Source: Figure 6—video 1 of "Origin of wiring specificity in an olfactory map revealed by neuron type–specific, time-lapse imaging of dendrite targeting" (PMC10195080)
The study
The authors label particular types of olfactory projection neurons (PNs) in Drosophila pupae and study, in fixed brains and in live brain explants, how their dendrites develop in the antennal lobe, the fly's first olfactory centre.

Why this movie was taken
Fixed brains give only snapshots, so the authors filmed one neuron for many hours. It is a wild-type DL1 PN, labelled as a single-cell MARCM clone with membrane GFP (mCD8-GFP, driven by GH146-GAL4; shown in yellow pseudo-colour). The brain was dissected 3 h after puparium formation (3h APF) and cultured at room temperature with the hormone 20-hydroxyecdysone. Two-photon z-stacks (4 µm steps) were taken every 20 min; the printed clock (HH:mm:ss) counts time ex vivo, from 0 to 21 h. Labels in the first frame mark the dendrites (arrowhead) and cell body (asterisk). Scale bar 10 µm. The antennal lobe is not counterstained, and the frames shown carry no orientation label.

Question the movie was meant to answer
How do the shape, extent and direction of a single DL1 PN's dendrites change, if at all, during culture?

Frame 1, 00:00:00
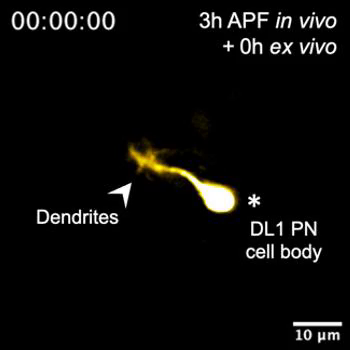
The neuron is a single projection neuron of the fly's olfactory relay. In the adult, a DL1 PN receives input from one type of olfactory receptor neuron in the DL1 glomerulus, which lies dorsolaterally in the posterior antennal lobe (PMC3038883), and its axon carries that signal to the mushroom body and lateral horn. Earlier work showed that PN dendrites pattern the lobe before receptor axons arrive (PMC3038883), so the dendrites must find their territory without their future partners. MARCM has freed only this cell from GAL80 repression, so mCD8-GFP outlines its membrane alone, while 20-hydroxyecdysone in the medium stands in for the pupal steroid signal that drives development.

At 3h APF the neuron is at an early stage of dendrite growth. Its soma, roughly 7 µm across, gives off one smooth primary neurite, which then bears a small tuft of short, fine twigs, spanning less than about 10 µm. Twigs leave the neurite on more than one side, although one much fainter, broken filament already seems to reach back toward the soma on a single side, so exploration may have begun before culture. No direction clearly dominates yet. The twigs are probably actin-rich, exploratory processes, though one time point cannot show their motility. The axon cannot be told apart from the tuft here. The test is whether this arbor enlarges, and whether it keeps branches on all sides or becomes biased toward one.

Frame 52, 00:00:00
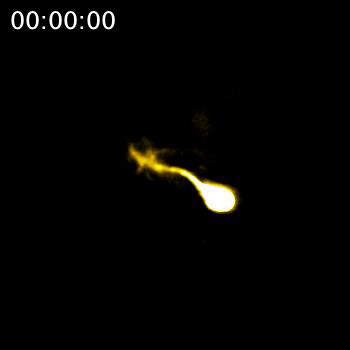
The neuron has not changed, because no developmental time has passed: the clock still reads zero, and the soma, primary neurite and dendritic twigs keep the same outline once the annotations are gone. This is the same time point shown again, so the stillness says nothing about whether the twigs are stable or motile. It simply confirms the baseline for the culture, a short tuft with fine twigs on more than one side of the neurite, against which later extension, retraction or directional bias can be judged.

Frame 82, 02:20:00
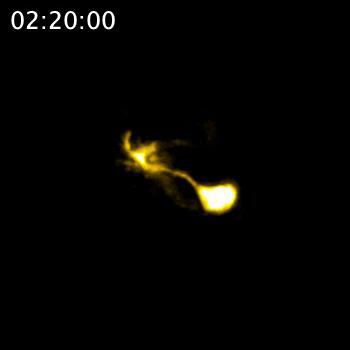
The DL1 PN is enlarging its dendritic arbor while remodelling it, so growth is exploratory rather than simple elongation. In the first hour the distal stalk extends by about 4 µm, while short fine twigs change from one 20-min time point to the next and the tuft thickens, most obviously on one side of the neurite. By 02:00 to 02:20 longer, faint branches reach back toward the soma on both sides of the neurite, and short twigs point away from the soma. The arbor has therefore widened without settling on one direction, although one side already carries more signal than the other.

This supports the earlier guess of motile twigs, probably driven by actin turnover, with membrane added as some lengthen; the long branches are too new to say whether any is stable. Sampling many directions could let the dendrite test local cues before committing. The bright distal stalk, which ends the interval hooked, may include the proximal axon, but this cannot be settled here. The primary neurite looks thinner and the soma broader, perhaps from slight tissue movement; coarse z-steps also limit confidence in the faintest branches.

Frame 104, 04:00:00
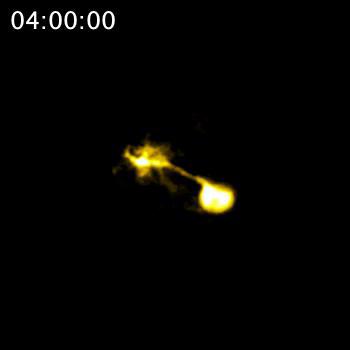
The DL1 PN is still exploring, and it now gives up some of its long reach for a denser local arbor. On one side of the neurite, the branch reaching back toward the soma lengthens and appears to fork by 03:00, then loses its far end by 03:20. By 03:40 short, spiky twigs have largely replaced it, so this branch was lost within about 40 minutes of its furthest reach. The branch on the opposite side also fades to a low point at 03:40. That side then sprouts again: by 04:00 its arbor covers roughly twice the area it did 20 minutes earlier, with several short twigs and a shorter remnant of the long branch.

Probably, branches lacking adhesive or microtubule support withdraw while actin-driven sprouting continues at the base. The soma rounds and the neurite straightens meanwhile, so tissue movement could account for part of the apparent shortening. Because the weaker side can still recover, neither side has clearly won and directional commitment is not yet evident.

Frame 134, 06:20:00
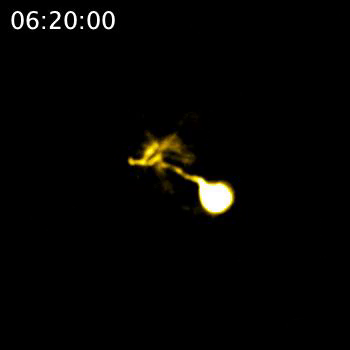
The DL1 PN turns an uneven arbor into a strongly biased one. On one side of the neurite, a long branch shoots out by 04:20, shortens within 20 to 40 minutes, and is followed by shorter branches that keep changing shape. That side already held about two thirds to four fifths of the arbor lying off the neurite. The sharp change comes between 05:00 and 05:20, when the opposite side loses about half of its area and falls to less than a tenth of that signal. It stays weak, and by 06:20 carries only a faint remnant while the favoured side bears a fan of several longer branches, some curving back toward the soma. The soma is also much brighter at 06:20, so brightness alone does not prove growth, but the imbalance between sides within the same frame is harder to explain that way.

Individual branches remain transient while their side persists, so the neuron probably favours a region through repeated sprouting and unequal retraction, perhaps guided by local adhesive or repulsive cues. In other work, loss of Sema-2a/2b, found ventromedially, or of its PN receptor Sema-1a shifts DL1 dendrites ventromedially (PMC5426794); nothing here reports those molecules. The distal stalk loses its hook and becomes smooth and nearly twig-free, strengthening the idea that it includes proximal axon turning out of the visible depth. Without orientation, the favoured side cannot be matched to the DL1 target.

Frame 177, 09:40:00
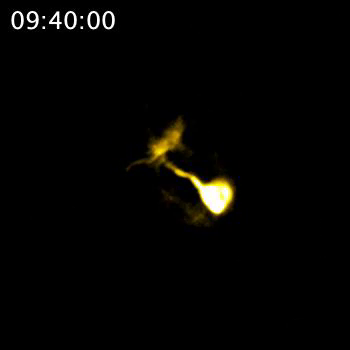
The DL1 PN is strengthening its directional choice: its dendrites now gather into one compact, one-sided tuft. The fan first narrows into a thick curved branch or bundle pointing back toward the soma, from 06:40 to 07:20. From 07:40 to 08:20, thin branches extend outward from the same side; by 09:40 the curved branch has largely disappeared and a dense tuft projects away from the neurite. On the opposite side, the connected remnant is gone by 07:20, leaving only tiny stubs.

The neurite keeps much the same course, so whole-cell rotation is an unlikely explanation. The side was therefore favoured before its branches settled on a heading, probably because new sprouts survive better along one heading while older ones withdraw, perhaps through local adhesion or repulsion.

The distal stalk thins to a smooth, curved thread, further supporting an axonal identity. Faint patches on the losing side near the soma return at 07:40 and are largest at 09:40. Similar patches were present before 06:00 but disappeared from 06:20 to 07:20, while the soma was at its brightest. They probably lie at another depth and move in and out of view. They have no visible connection to this arbor, so they cannot be counted as its dendrites, but some out-of-plane branches on that side cannot be excluded.

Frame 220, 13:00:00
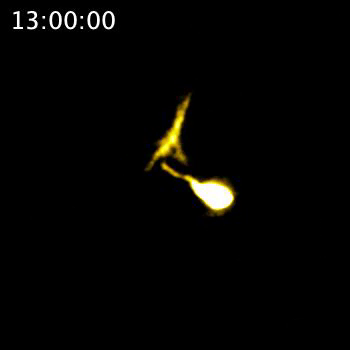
The DL1 PN keeps its dendrites on the favoured side but reorganises them around one dominant branch. Until 10:40 the tuft stays compact with changing short twigs. By 11:40 it has a thick lobe curving back toward the soma and short spikes elsewhere. Then, between 11:40 and 12:00, a branch projecting away from the neurite gains about 5 µm of reach in a single 20-minute step. It lengthens by 1 to 2 µm more and thickens by 13:00, while the soma-directed lobe thins to a short branch and the spikes mostly go. Over the same hour the arbor comes to hang off the neurite's end by a thin, dim link, so a stalk may be forming between neurite and dendrites.

Probably, one exploratory process found favourable adhesion and gained microtubules and membrane while its rivals withdrew. Faint signal beyond the tuft at 10:40 and 11:40 hints at a fine forerunner, so part of the sudden growth may be thickening of a filament that was too faint to see. The branch persists in all four time points from 12:00 to 13:00, longer than the early long branches held their reach.

The faint patches drop out at 11:00 as the soma and tuft brighten, which points to a change in imaged depth. The presumed axon instead shortens step by step from 10:40 to about 12:00, so local retraction or a gradual tilt out of view is as likely as a single depth shift.

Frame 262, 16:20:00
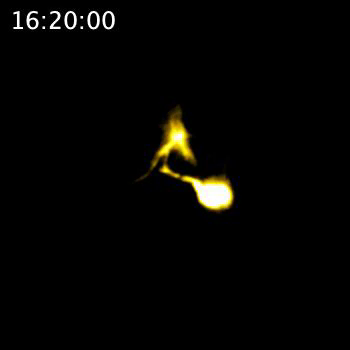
The DL1 PN is consolidating its dendrites on the favoured side, with its longest branch giving up reach as the arbor thickens. The outward branch reaches furthest around 13:20, then draws back gradually by about 4 µm. Its tip becomes blunt and faintly split by 14:40, and by 16:20 it is shorter, broader and fuzzy. Unlike earlier long branches, which lost their reach within about 40 minutes, this one has lasted some four hours, so it is probably better supported by adhesion and microtubules. Meanwhile the soma-directed branch changes shape repeatedly until about 15:00, then lengthens and thickens by 15:40 and holds. Two main branches now share a bright, thick base, where membrane or closely packed twigs may be gathering, although overlap in depth could add to the brightness. This base stands off the neurite on a thin link.

The opposite side stays bare, so the choice of side outlasts changes in branch length. The presumed axon stays visible throughout and gains a longer, fine end from about 15:20. Its slow shortening earlier and slow lengthening now fit either tilting through the imaged depth or real retraction and regrowth, and the membrane label cannot separate them.

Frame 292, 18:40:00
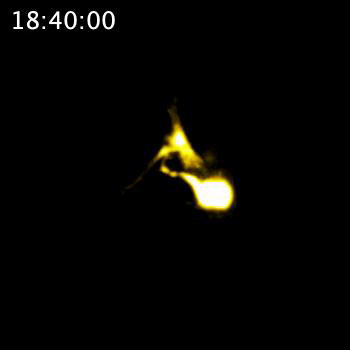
The DL1 PN keeps its dendrites on the favoured side while the tips of its two main branches keep changing. The outward branch slims from its blunt, fuzzy form to a fine taper by 17:20, and at 18:40 its faint tip reaches slightly beyond its 16:20 length. The shared base stays thick while the tips still explore, probably through actin-driven protrusion.

The outward tip and the distal part of the presumed axon fade at 17:40 and are missing at 18:00, then both return at 18:20. At 18:00 an isolated fleck remains close to where the axon's end had been, so the thread was probably still in place but out of the imaged depth. This coordinated loss and quick return favour a depth shift over two independent retractions. By 18:40 the axon is longer than at 16:20, though it had already reached about that length at 17:00.

The soma-directed branch changes from a narrow spike to a wide, ragged lobe, but the step comes at 18:20, in the same time point as the brightening of the whole arbor and the apparent enlargement of the soma. Some of the broadening may therefore be branches coming into view; new twigs or added membrane could supply the rest. A faint patch beside this lobe could be fine twigs, but no connection is clear. The opposite side stays bare, so the choice of side persists despite continued tip remodelling.

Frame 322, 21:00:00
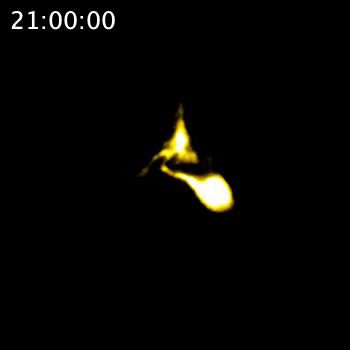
The DL1 PN ends the culture with its directional choice intact and its branch tips still remodelling, so it has settled on a side but not on a final branch pattern. The outward branch draws back to a blunt cone by 19:20, puts out a fine tip again by 19:40, and keeps it to 21:00, always from the same bright core. The soma-directed lobe narrows and fades by 20:00, then returns as a shorter, ragged wedge. Probably, a microtubule-supported core persists while actin-rich twigs at its edges turn over.

The presumed axon shortens gradually, leaving a thicker, uneven end. The outward dendrite keeps its tip meanwhile, so one depth shift explains this less well than before; local bending out of view or real retraction is possible.

Across 21 h, early twigs on both sides gave way to a one-sided arbor, which supports exploration followed by selective branch survival. Whether that side leads to the DL1 target cannot be told without orientation.

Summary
A projection neuron's dendrites must find a territory in the antennal lobe, and this DL1 PN appears to do so by sprouting widely and keeping only some branches. At 0 h its neurite bore a short tuft with twigs on more than one side. By 02:20 longer, faint branches reached back on both sides. Until about 05:00 long branches came and went, some within 40 minutes, and the weaker side still resprouted at 04:00. By 05:20 that side held less than a tenth of the off-neurite dendrite signal; by 06:20 the favoured side carried a fan of branches and the other a remnant, gone by 07:20. By 09:40 the arbor was a compact, one-sided tuft. A long outward branch appeared between 11:40 and 12:00, and by 15:40 it shared a thick base with a second, soma-directed branch. From then to 21:00 the base persisted while the tips changed, although the loss and return at 18:00 was probably a depth shift. Actin-driven probing, followed by adhesion and microtubule support in surviving branches, probably explains this, but the membrane GFP reports none of them. The smooth distal thread is probably proximal axon: in another explant from this study, PN axons already extend to the lateral horn at the start of culture.

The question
The movie partly answers it. Shape clearly changes, from a tuft of fine twigs (00:00) through a broad, many-sided arbor (02:20) to two main branches on a thick base (16:20, 21:00). Direction also changes clearly within the image: branches on both sides give way to a one-sided arbor from about 05:20, evident at 09:40 and kept to 21:00. Extent changes unevenly: projected area fluctuates without a steady rise, but reach on the favoured side roughly doubles, from about 7 µm off the neurite's line at 03:00 to about 15 µm at 13:00, then partly shrinks. Faint, out-of-plane branches could be missed, so extent is the least certain. Without a lobe counterstain or orientation label the favoured side cannot be assigned to the DL1 target. If this view matches the study's labelled explant, where cell bodies lie lateral and axons turn dorsally, the favoured side would be dorsal, as expected for DL1; that is a guess. One cell cannot show how typical this is.

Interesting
1. The dendrite's bright core lies on the neurite at 02:20 but roughly 7 µm off it at 16:20, joined by a thin link near a bend. Meanwhile the distance from soma to the point where dendrites leave shortens in projection from about 18 to 12 µm. The cell may build a dendritic trunk, or tissue may tilt or pull the arbor sideways. I am moderately sure of the displacement, not its cause. Label microtubules and neighbouring neuropil together.

2. The neuron chose a side hours before settling its main branches. Side choice (about 05:20) and the lasting outward branch (12:00) may be separate steps. I am fairly sure of the order in this cell. Film more DL1 clones with a lobe counterstain, and remove candidate guidance receptors singly, beginning with Sema-1a, whose loss shifts DL1 dendrites ventromedially (PMC5426794).

3. Faint patches at 09:40 lie near where a losing-side branch ran at 02:20, without a visible connection. Lost branches may sometimes fragment rather than retract. I have low confidence: the patches vanish from 06:20 to 07:20 and then return, which fits signal at another depth, perhaps from out-of-plane branches or background, better than debris. They are gone from 11:00. Use finer z-steps and faster imaging, and mark glial engulfment.

